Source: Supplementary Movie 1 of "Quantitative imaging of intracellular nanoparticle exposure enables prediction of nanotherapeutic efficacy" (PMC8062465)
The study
The authors build a pH-sensitive polymer nanoparticle carrying two fluorescent modules, intended to tell particles inside cells from particles outside, and test it in cultured cells and in tumour-bearing mice.

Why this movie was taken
It is part of the basic test of the probe in culture. Living A549 human lung cancer cells are filmed by confocal microscopy (60x oil objective) from the moment medium containing the visible-light version of the probe (100 µg/mL) is added; the medium is not removed. Four panels: top left, BDP (green), the 'OFF-ON' module, designed to be dark above about pH 6.3 and bright below it; top right, Cy3.5 (red), the 'always-ON' module, designed to fluoresce whatever the pH; bottom left, merge with nuclei stained by Hoechst 33342 (blue); bottom right, O/A (white), the computed ratio of OFF-ON to always-ON signal. Stated imaging is 1 frame per minute for 30 min; the printed clock runs from 00:00:00 to 00:30:00. No scale bar is visible in the frames supplied.

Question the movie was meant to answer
Where, and when, does each module give signal in and around the cells after the probe is added, and what does the ratio image show?

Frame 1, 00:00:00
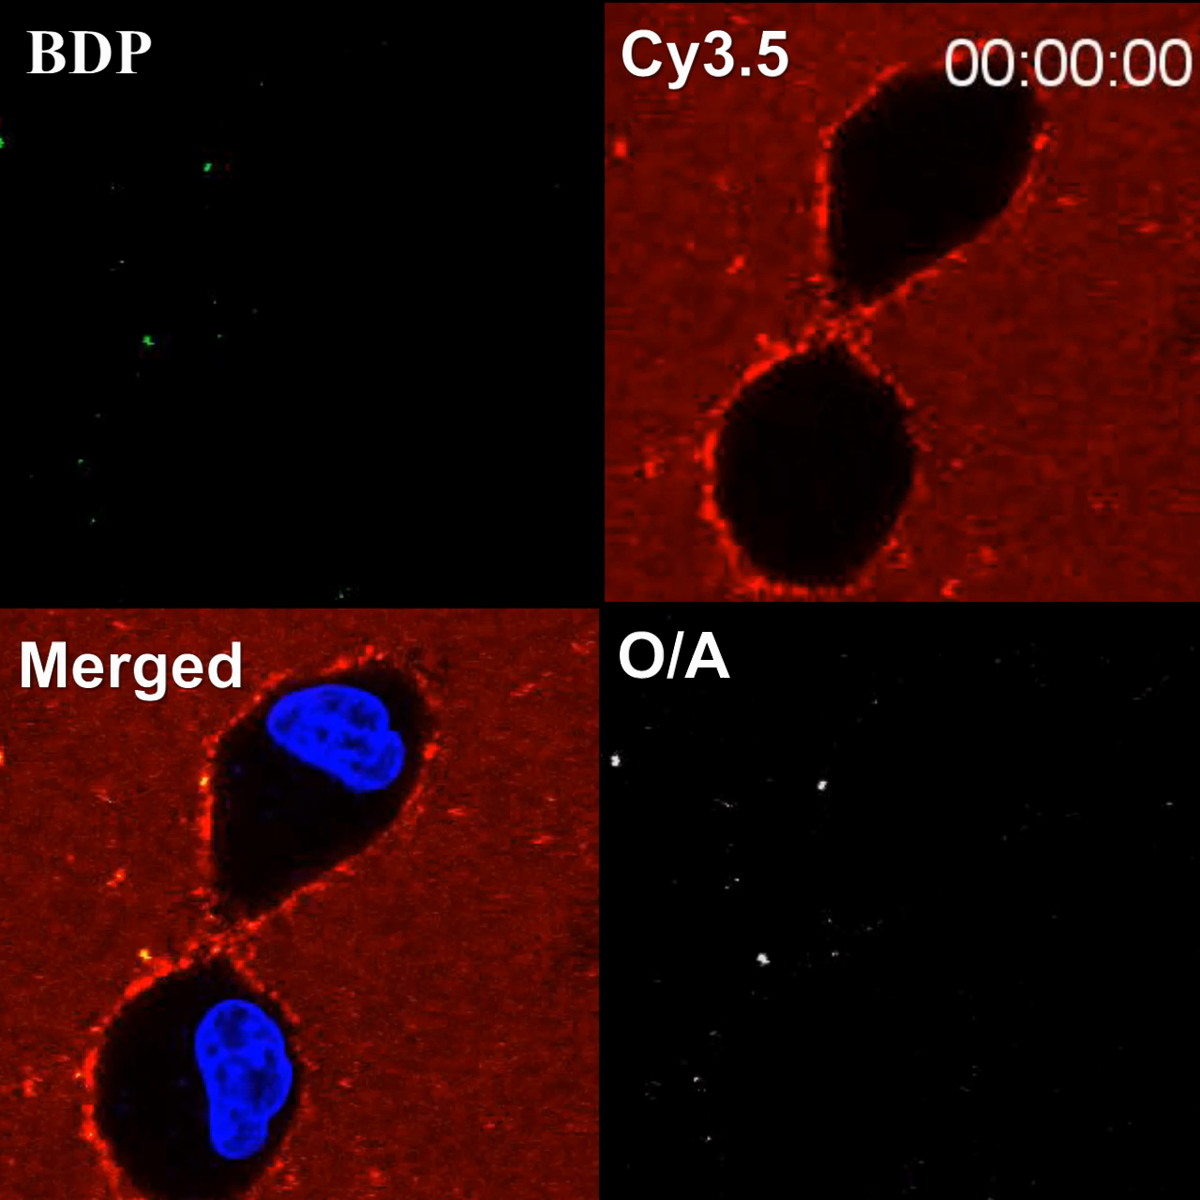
These are two living A549 lung cancer cells, touching at their tapered ends and bathed in probe. Cells like these continually pinch off plasma membrane as endocytic vesicles, which V-ATPase proton pumps acidify. In other work, pH falls from about 7.4 outside to roughly 6.0-6.5 in early endosomes and below 5 in lysosomes, so a switch near 6.3 should trip soon after uptake. In pH-sensitive polymer particles of this kind, protonation typically loosens the assembly and relieves dye quenching. Cy3.5 should therefore report where particles are, BDP which ones have met acid, and O/A how far each is activated.

At time zero the particles are still essentially extracellular. Cy3.5 fills the medium and concentrates in a patchy rim on both cells, so particles are already adsorbing to the surface, while the cell interiors, with their intact Hoechst-stained nuclei, exclude them. The membrane is evidently a barrier to free entry. BDP and O/A are nearly dark despite abundant probe, as expected at neutral pH. The few BDP specks include two at or just outside cell margins and one out in the medium; aggregates or incompletely quenched particles are likelier than acidified endosomes, though very early uptake at the margins cannot be excluded.

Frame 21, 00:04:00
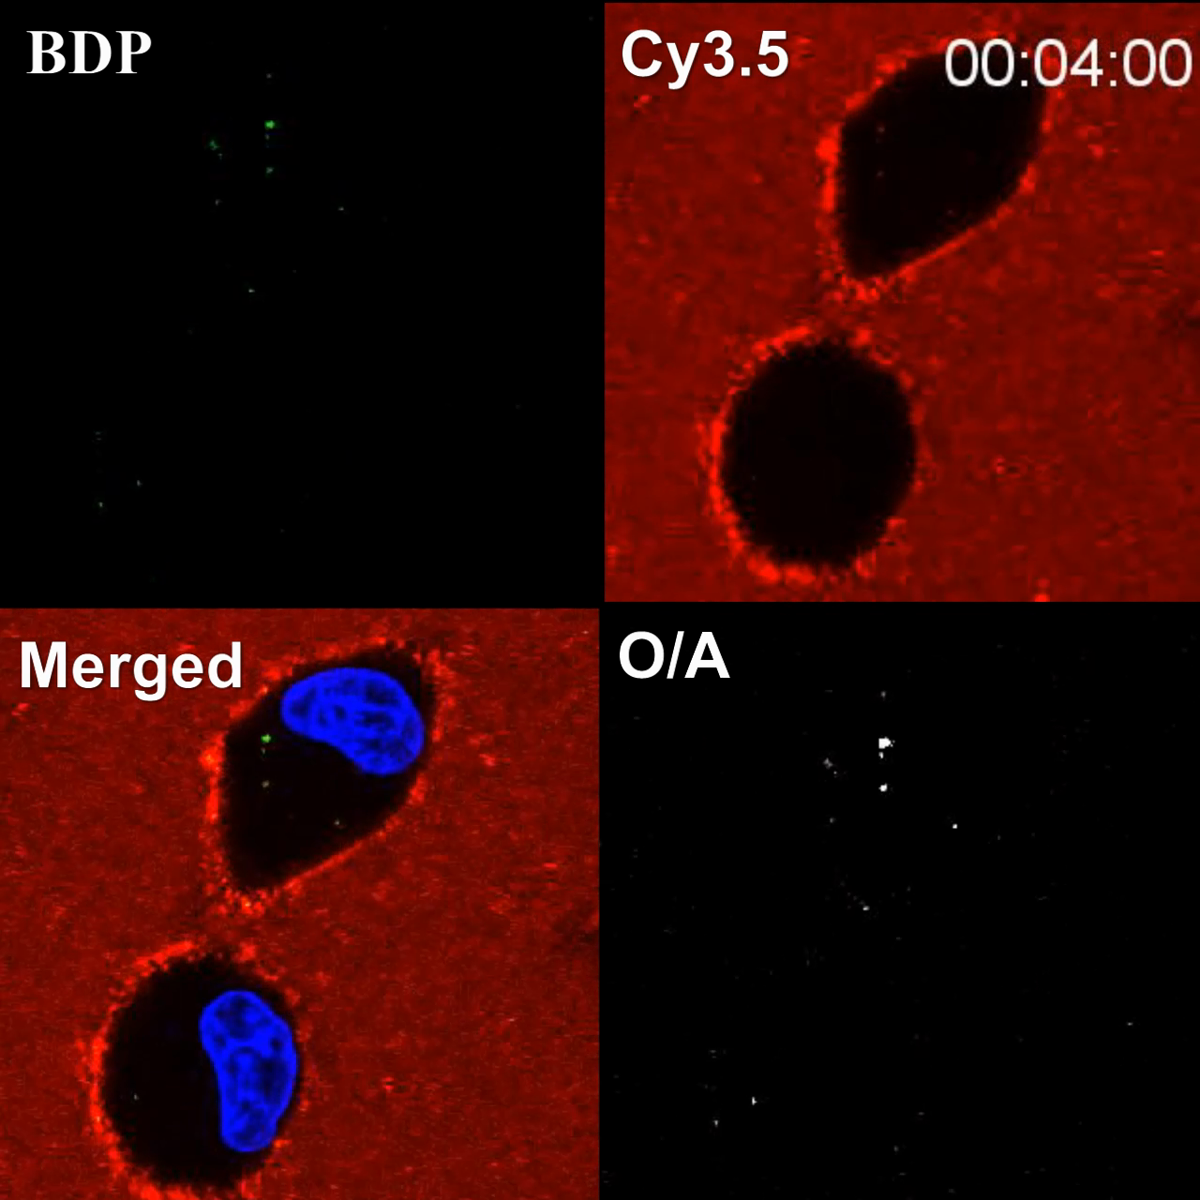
The upper cell now contains the first convincing acidified endosomes. By 4 min, BDP marks two small puncta in its cytoplasm beside the nucleus and a fainter one across the cell, and O/A is bright at the two beside the nucleus. Faint Cy3.5 at these two supports real particle cargo. The lower cell has at most a weak speck. Early endosomes can cross pH 6.3 within minutes of internalisation in other cells, so V-ATPase-driven switching fits. The nuclear outline and the cell contact change at the same step, however, so a slight focus shift may have revealed vesicles formed earlier.

The medium and the thickened rim still carry strong Cy3.5 with little BDP, so surface binding alone does not switch the probe. BDP specks in the medium come and go, as drifting aggregates would. One at the upper cell's margin, however, has held its place in every sample from 0 to 4 min, starting before any cytoplasmic endosome lit up, which favours a surface-bound cluster over one being internalised.

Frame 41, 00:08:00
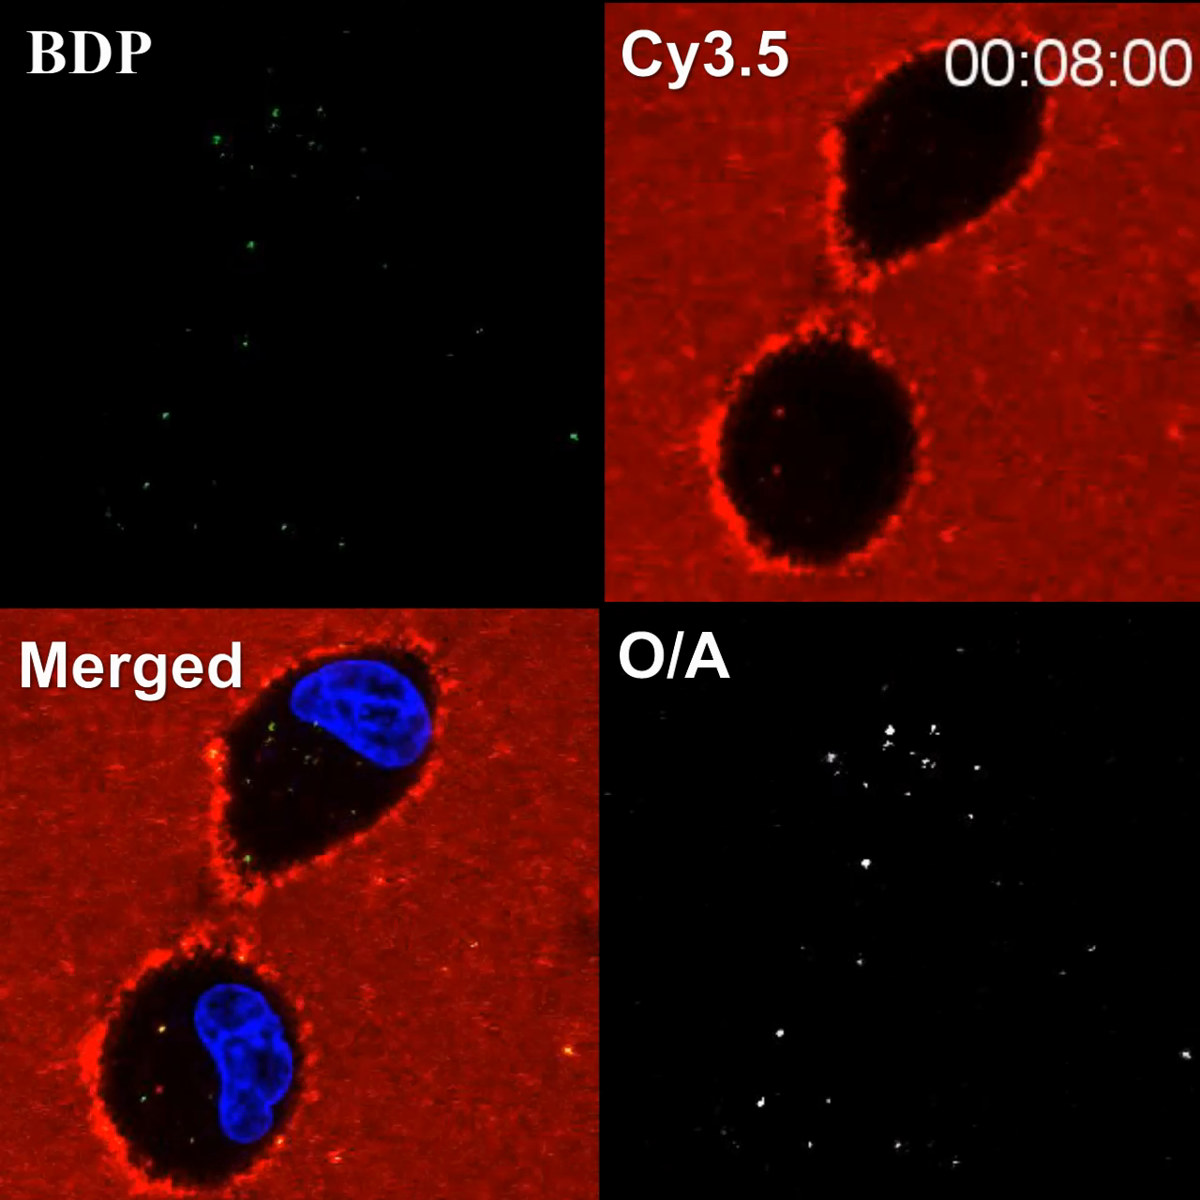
Both cells are now taking up probe, and the count of acidified endosomes is rising, though unevenly from minute to minute as vesicles probably move in and out of the thin optical section. BDP and O/A puncta in the upper cell now cluster beside the nucleus, where endosomes usually gather through dynein transport, although no single vesicle can be followed there. Another BDP spot has stayed near this cell's tapered tip since 6 min, probably local uptake.

The lower cell separates uptake from activation: one Cy3.5 punctum carries BDP and bright O/A, while another has almost none, likely a newer vesicle still above the switching pH. At 6 min a Cy3.5-only spot lay near where the activated one is now; it may have acidified, but it was not seen at 7 min.

The tapered contact between the cells has meanwhile opened into a gap, their dark interiors now about half as far apart again as at 0 min, with only sparse Cy3.5 between them. Slow retraction or a focus change could each do this.

The rim remains mostly dark in BDP, apart from the fixed spot on the upper cell. A BDP-positive, Cy3.5-bright speck out in the medium, however, shows that O/A is not strictly intracellular.

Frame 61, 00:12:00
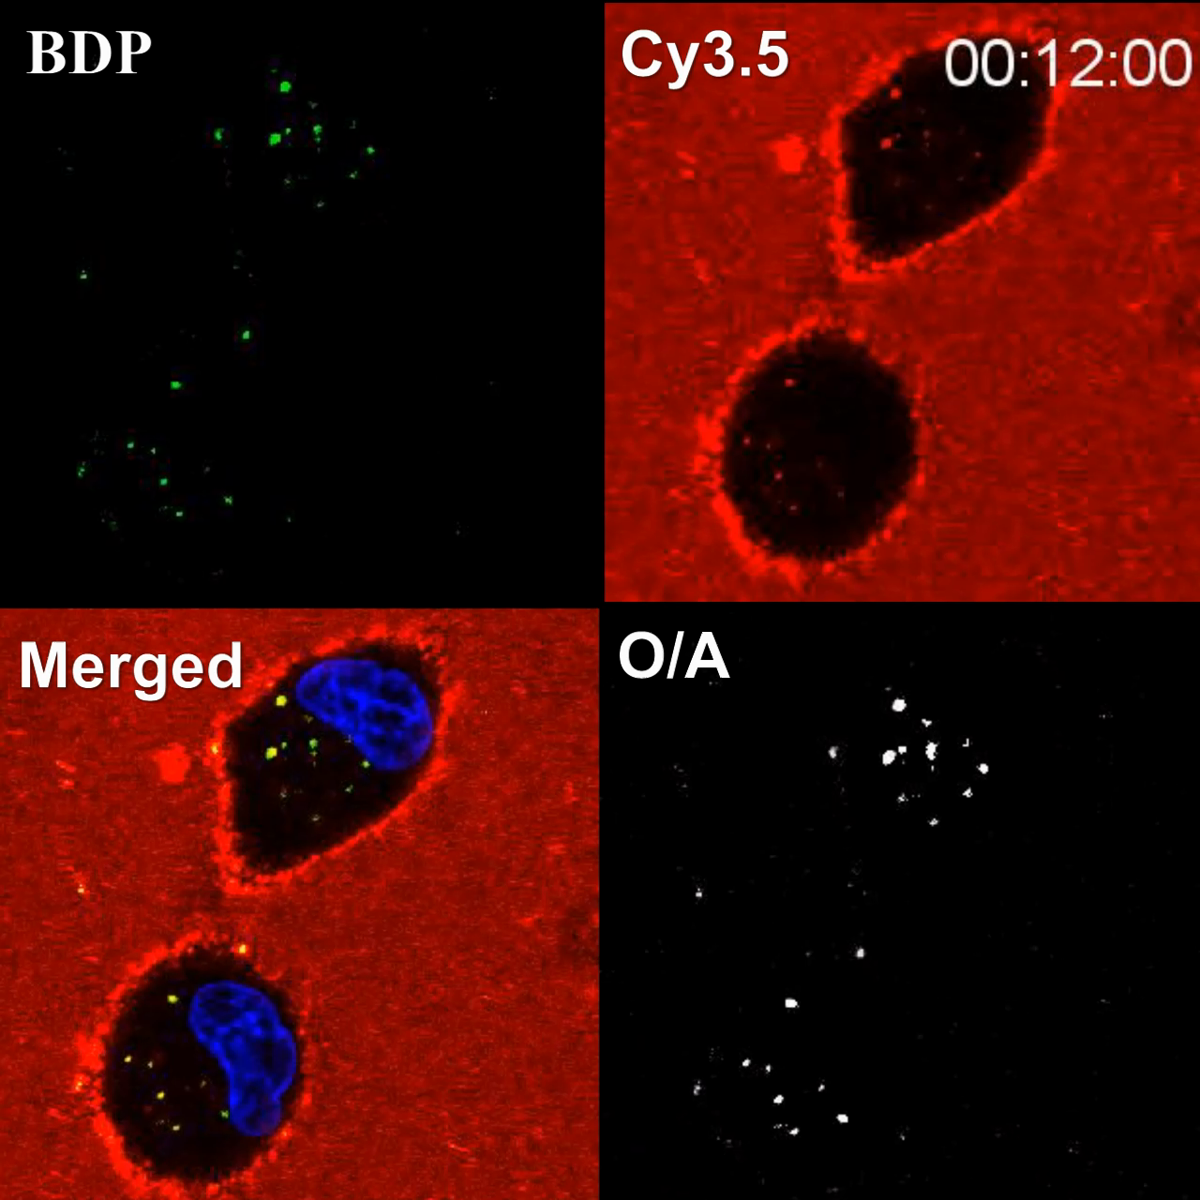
Both cells are now loading acidified endosomes faster than new vesicles alone would suggest. In the upper cell, BDP puncta brighten sharply from 9 min and become larger beside the nucleus, and Cy3.5 becomes visible in several of them. Because Cy3.5 reports particle load, these endosomes are probably gaining cargo, perhaps by fusing with one another, as well as acidifying. The spot near this cell's tip is gone, while a similar one appears farther inward from 9 to 11 min. That fits inward transport, though minute sampling cannot prove identity.

The lower cell lags. At 9-10 min its puncta carry Cy3.5 with mostly weak BDP; by 12 min most carry both, with bright O/A, suggesting that uptake precedes switching, though a small focus change may contribute.

A large Cy3.5 aggregate outside the upper cell stays dark in BDP and O/A, so dense probe alone does not switch. However, a BDP-positive spot persists at the lower cell's rim, either a surface cluster or a very peripheral endosome.

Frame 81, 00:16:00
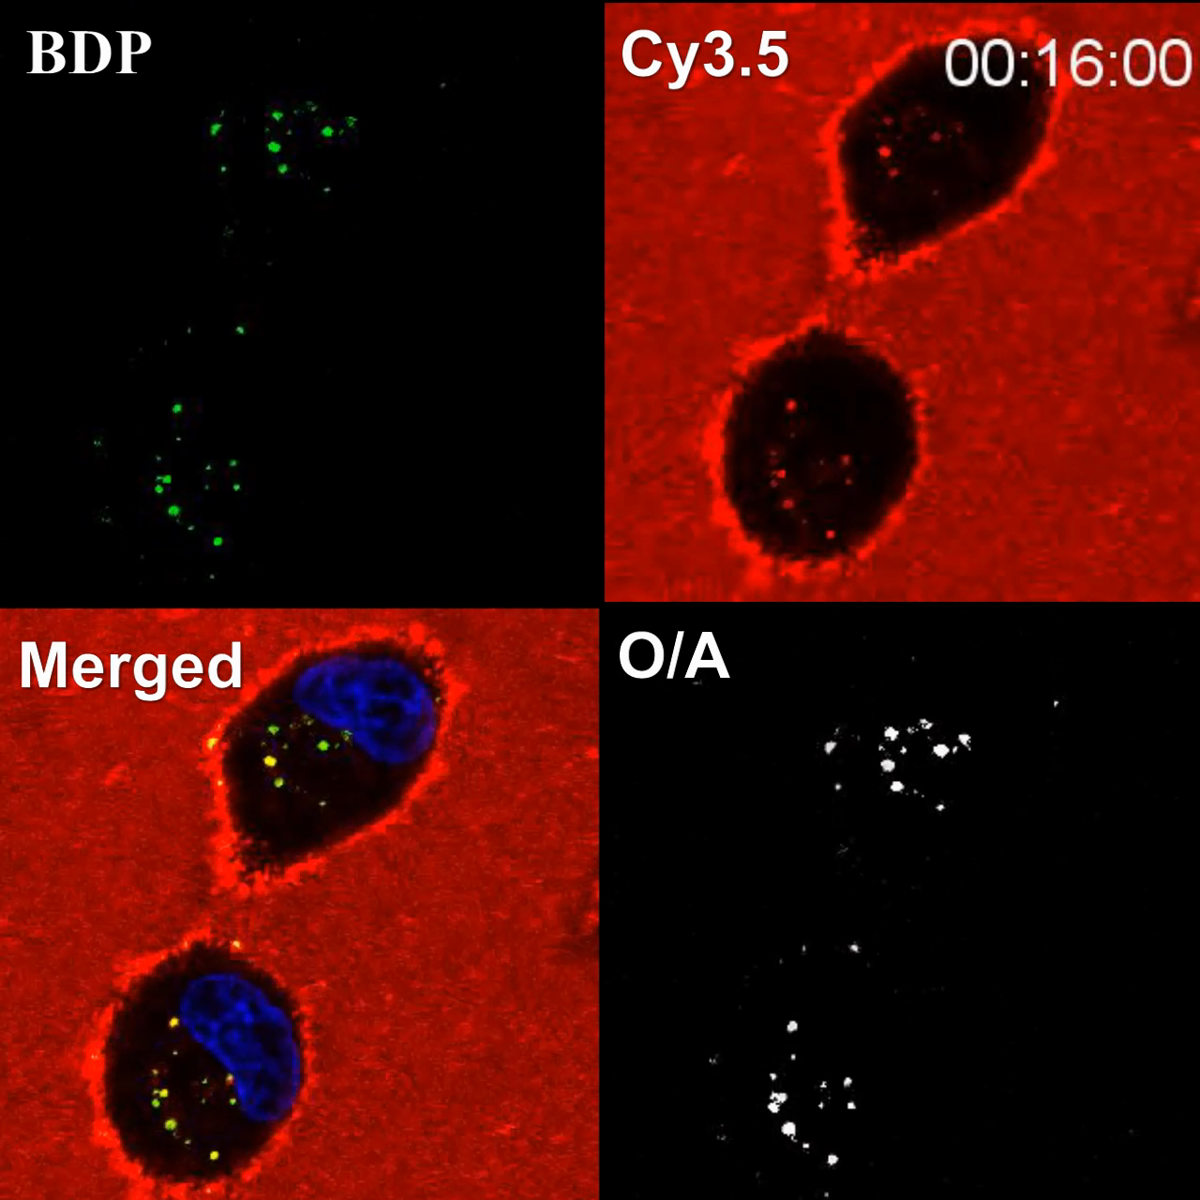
The lower cell has largely caught up, and both cells now hold a cluster of acidified, probe-loaded endosomes. Its BDP puncta multiply by 14 min, and by 16 min the largest carry clear Cy3.5 as well as bright O/A. Its total endosomal BDP and Cy3.5 have each about doubled since 12 min, while Cy3.5 in the medium rose by less than a tenth, so the gain is in cargo as well as switching. Its puncta lie slightly deeper in the cell than at 12 min, but not steadily so from minute to minute, and both nuclear outlines are changing, so inward dynein-driven transport is possible rather than shown.

The upper cell's count dips at 14 min and recovers, leaving its total near the 12 min level. Its puncta differ in BDP relative to Cy3.5. Because related polymer probes switch over only 0.2-0.3 pH unit (PMC4600749, PMC9010411), this probably reflects mixtures of switched and newly arrived particles, or vesicle movement between channel scans, rather than a graded pH; the near-uniformly white O/A spots cannot rank them.

One BDP-positive spot stays on each cell's rim, favouring surface-bound clusters over endosomes in transit. An extracellular aggregate at 13 min is also BDP- and O/A-positive, so the earlier dark aggregate does not represent all extracellular probe.

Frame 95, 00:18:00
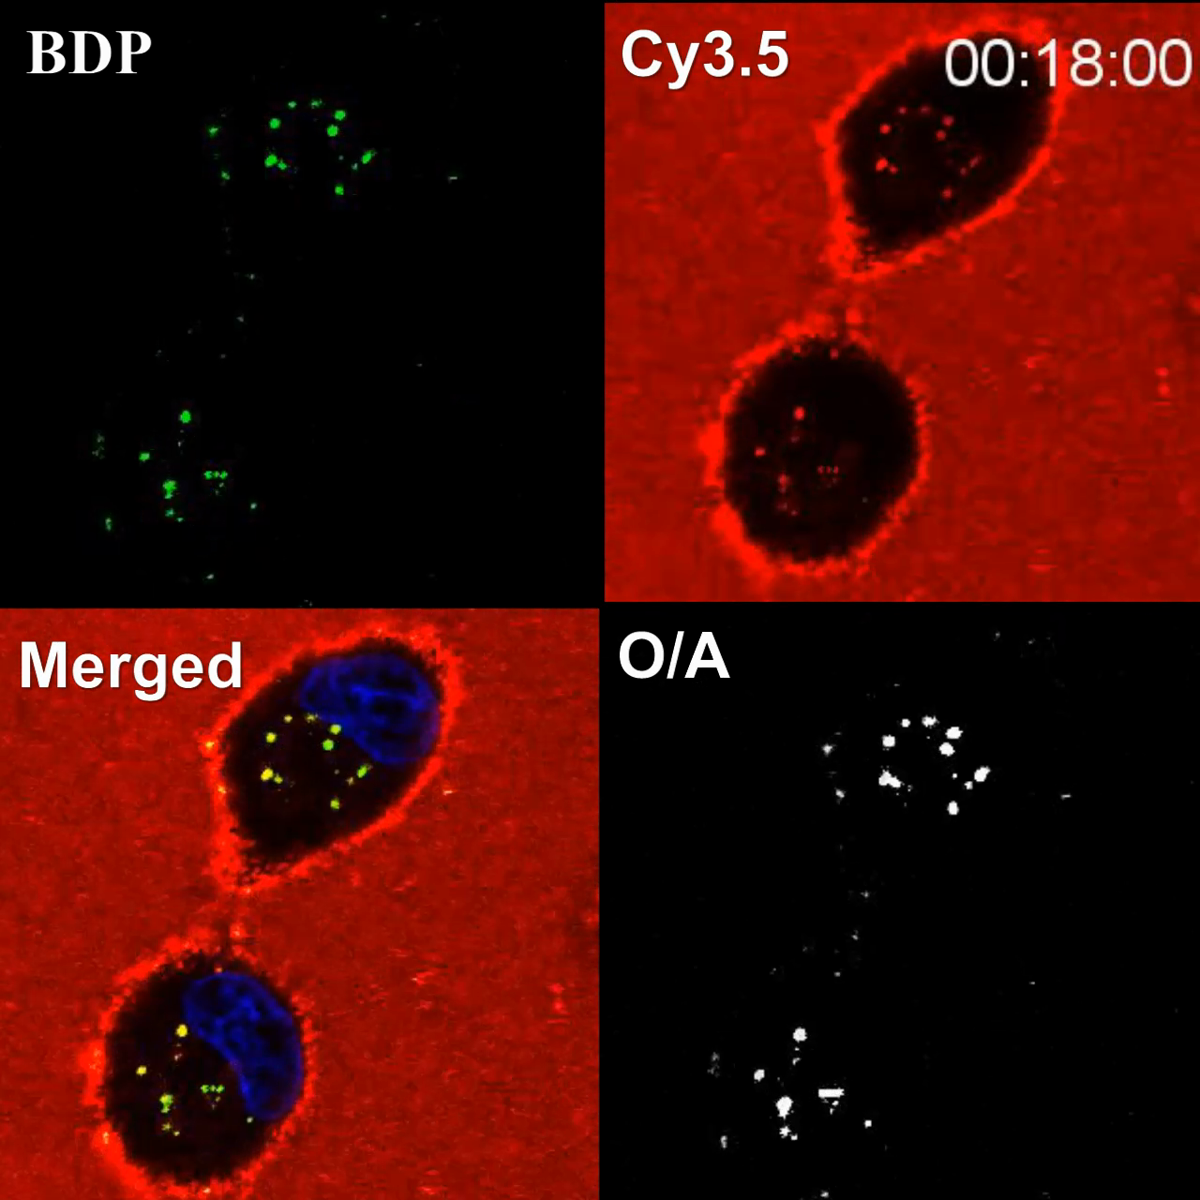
The upper cell continues to load its acidified endosomes. By 18 min, more of its BDP puncta carry distinct Cy3.5, and its total endosomal BDP has risen by more than half since 16 min while the medium's Cy3.5 did not rise, which points to accumulating cargo, although focus could contribute. They now form a loose arc beside the nucleus, already different from their arrangement at 17 min, so these vesicles are probably being transported within each one-minute gap, too fast to track individually.

The lower cell is rearranging rather than clearly gaining endosomes. Its lowest punctum is gone by 18 min, while a Cy3.5- and BDP-positive one on the outer side, already present at 17 min, is brighter and slightly farther out, so movement may not be simply inward. A row of small spots beside its nucleus could be several vesicles or one moving during the scan, and O/A merges them into a bar, making it poor for counting.

The upper cell's rim spot persists and fainter BDP beads now lie below it along the same edge, but the lower cell's rim spot near the contact faded at 17 min, weakening the stable surface-cluster reading there. Between the cells, Cy3.5 outlines narrow strands, probably probe-coated membrane tethers, with little BDP.

